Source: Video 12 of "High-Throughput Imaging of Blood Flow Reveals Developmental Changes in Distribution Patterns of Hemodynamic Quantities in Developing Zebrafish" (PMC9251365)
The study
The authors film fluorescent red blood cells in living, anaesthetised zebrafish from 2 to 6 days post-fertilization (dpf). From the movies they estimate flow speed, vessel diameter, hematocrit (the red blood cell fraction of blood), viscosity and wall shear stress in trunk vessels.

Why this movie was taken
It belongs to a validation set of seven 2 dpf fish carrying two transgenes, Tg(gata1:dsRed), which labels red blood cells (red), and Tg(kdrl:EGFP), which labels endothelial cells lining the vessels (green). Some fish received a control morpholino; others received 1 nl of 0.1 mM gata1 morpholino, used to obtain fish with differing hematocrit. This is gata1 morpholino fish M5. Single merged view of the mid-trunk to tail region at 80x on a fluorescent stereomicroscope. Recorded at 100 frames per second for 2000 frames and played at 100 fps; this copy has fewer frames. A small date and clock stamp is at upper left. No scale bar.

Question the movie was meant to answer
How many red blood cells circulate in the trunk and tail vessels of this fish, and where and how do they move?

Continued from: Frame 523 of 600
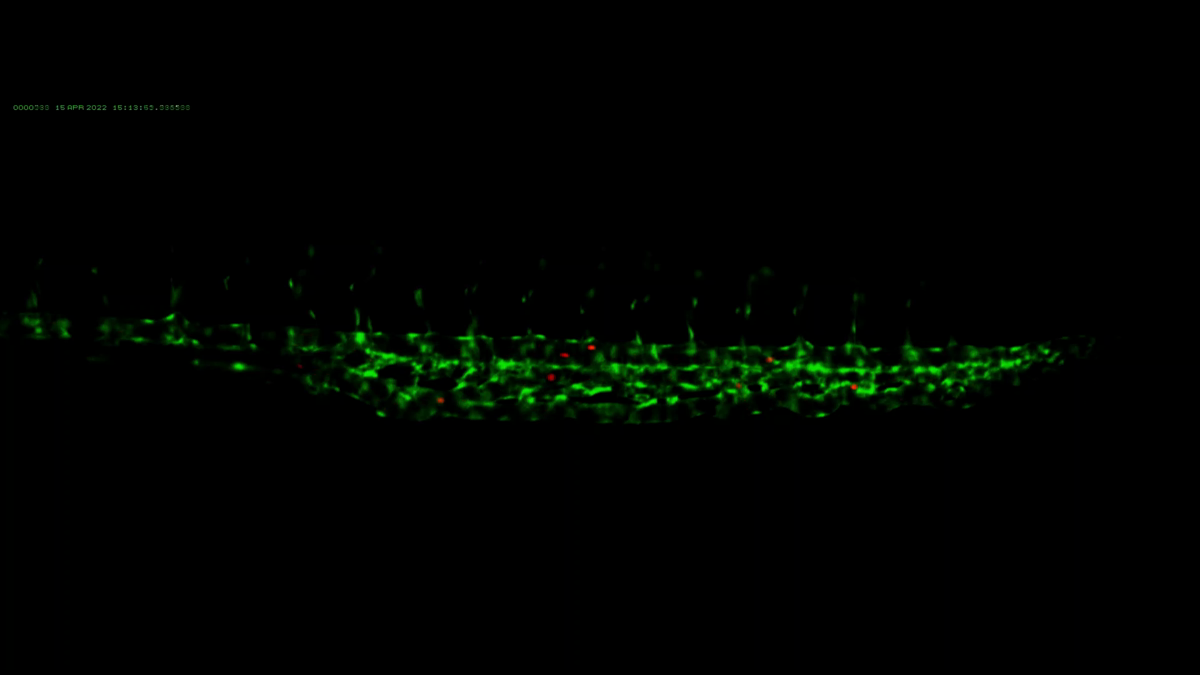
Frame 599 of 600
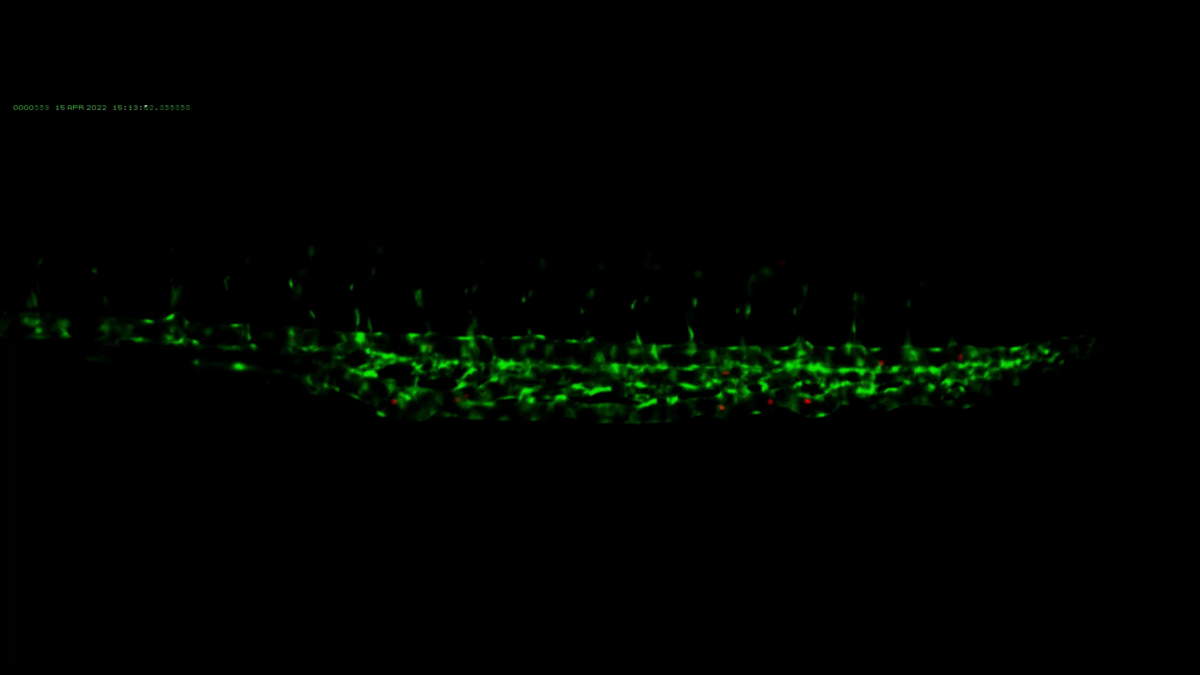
One intersegmental vessel near the tail twice carries an erythrocyte up from the artery into the dorsal longitudinal vessel. Both cells run along the artery's dorsal wall to the base, leave it as a beat surges and climb the vessel within about 0.2 s, then travel headward more slowly. The second starts about 1.6 s after the first. The first rounds the arch two intersegmental vessels farther headward and descends there; a cell then appears in the dorsal plexus below, about 0.8 s after the first cell left the artery. The second has reached the arch when the movie ends. This repeats the circuit seen once before, through the same two vessels, so the route is open, with one vessel arterial and the other venous. In other gata1 morphants, intersegmental lumens narrow as hematocrit falls (PMC10721208), which would further limit such entries.

In the main loop, visible cells rise from about eight to 15, then fall to about nine, mostly in the ventral plexus. Two probable trunk-artery tracks cover similar tailward distances, so arterial flow is sustained. Unchanged endothelium and cells that keep moving point to sparse erythrocytes, not failing vessels, as this fish's main defect.

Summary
In this tail, arterial pressure drives erythrocytes tailward through the caudal artery. They turn near the tail end and return headward through the honeycombed venous plexus. Times assume a 20 s recording; every third frame step spans about a third more time than the others.

About a dozen dsRed cells are visible at the start, rising to nearly 20 by 1.4 s. They drain to two or three just before 4 s, refill to about 20 by 5.5 s, hold that level until about 6.6 s, then fall to nine by 7.3 s. Sparse traffic, down to about four cells, lasts until roughly 12 s. Numbers then recover to mostly 8–15, ending near nine.

Arterial cells surge and slow every 0.32 s, about three heartbeats per second. Plexus cells pulse slightly later and less strongly. Three times, an erythrocyte climbs one intersegmental vessel near the tail and runs headward along the dorsal longitudinal vessel; two are followed down a second intersegmental vessel toward the plexus. Another cell descends a third vessel. The kdrl:EGFP endothelium keeps its pattern. One dim cell rocks in place near the headward end of the plexus for about the first 5 s without stopping flow.

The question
The movie answers this well for what is visible. About 2–22 erythrocytes are discernible at once, typically ten: about 20 at frames 165–197, nine at frame 219, 15 near frame 570 and nine at frame 599. These are instantaneous visible counts, not the fish's total; dim, overlapping or out-of-focus cells are missed, and cells outside the field are not counted.

Frames 167–181 show tailward pulsatile arterial flow and headward plexus return; frames 171, 193 and 334–340 best support the turn between them. Intersegmental transit is real but rare (frames 126–150, 189–210, 533–560 and 581–600). In a control-morpholino fish from the same set, about 170–200 dsRed signals are resolved at once and most intersegmental vessels carry cells; the other severely affected gata1 morphant shows about 10–26. The scarcity therefore fits gata1 knockdown.

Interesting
1. Erythrocytes arrive in uneven groups. Random spacing of few cells, or incomplete mixing in the heart, could cause this. I am confident of the variation, not its cause. Arrival times over several minutes, compared with a random model and with heart imaging, would test it.

2. The pulse weakens along the loop. Averaged over the whole movie, speed swings about eightfold in the trunk and proximal artery, five- to sixfold mid-tail, fourfold distally and threefold in the plexus, which lags by about 0.03–0.07 s. Wall compliance and branching could filter the pulse. I am confident of the gradient; the lag is close to the frame spacing. Full-rate tracking with wall-diameter measurements, across fish of different hematocrit, would test whether vessel walls or blood viscosity matters more.

3. The same intersegmental vessel admits all three climbing cells, while most arterial cells pass every branch. Arterial or venous identity could select it: in other embryos, losing erythrocytes by gata1 knockdown disturbs how intersegmental vessels divide into arteries and veins (PMC6294260). Near-wall skimming or unequal lumen width could also act. I am confident of the route, not of what selects it. A plasma tracer would separate plasma perfusion from cell entry.

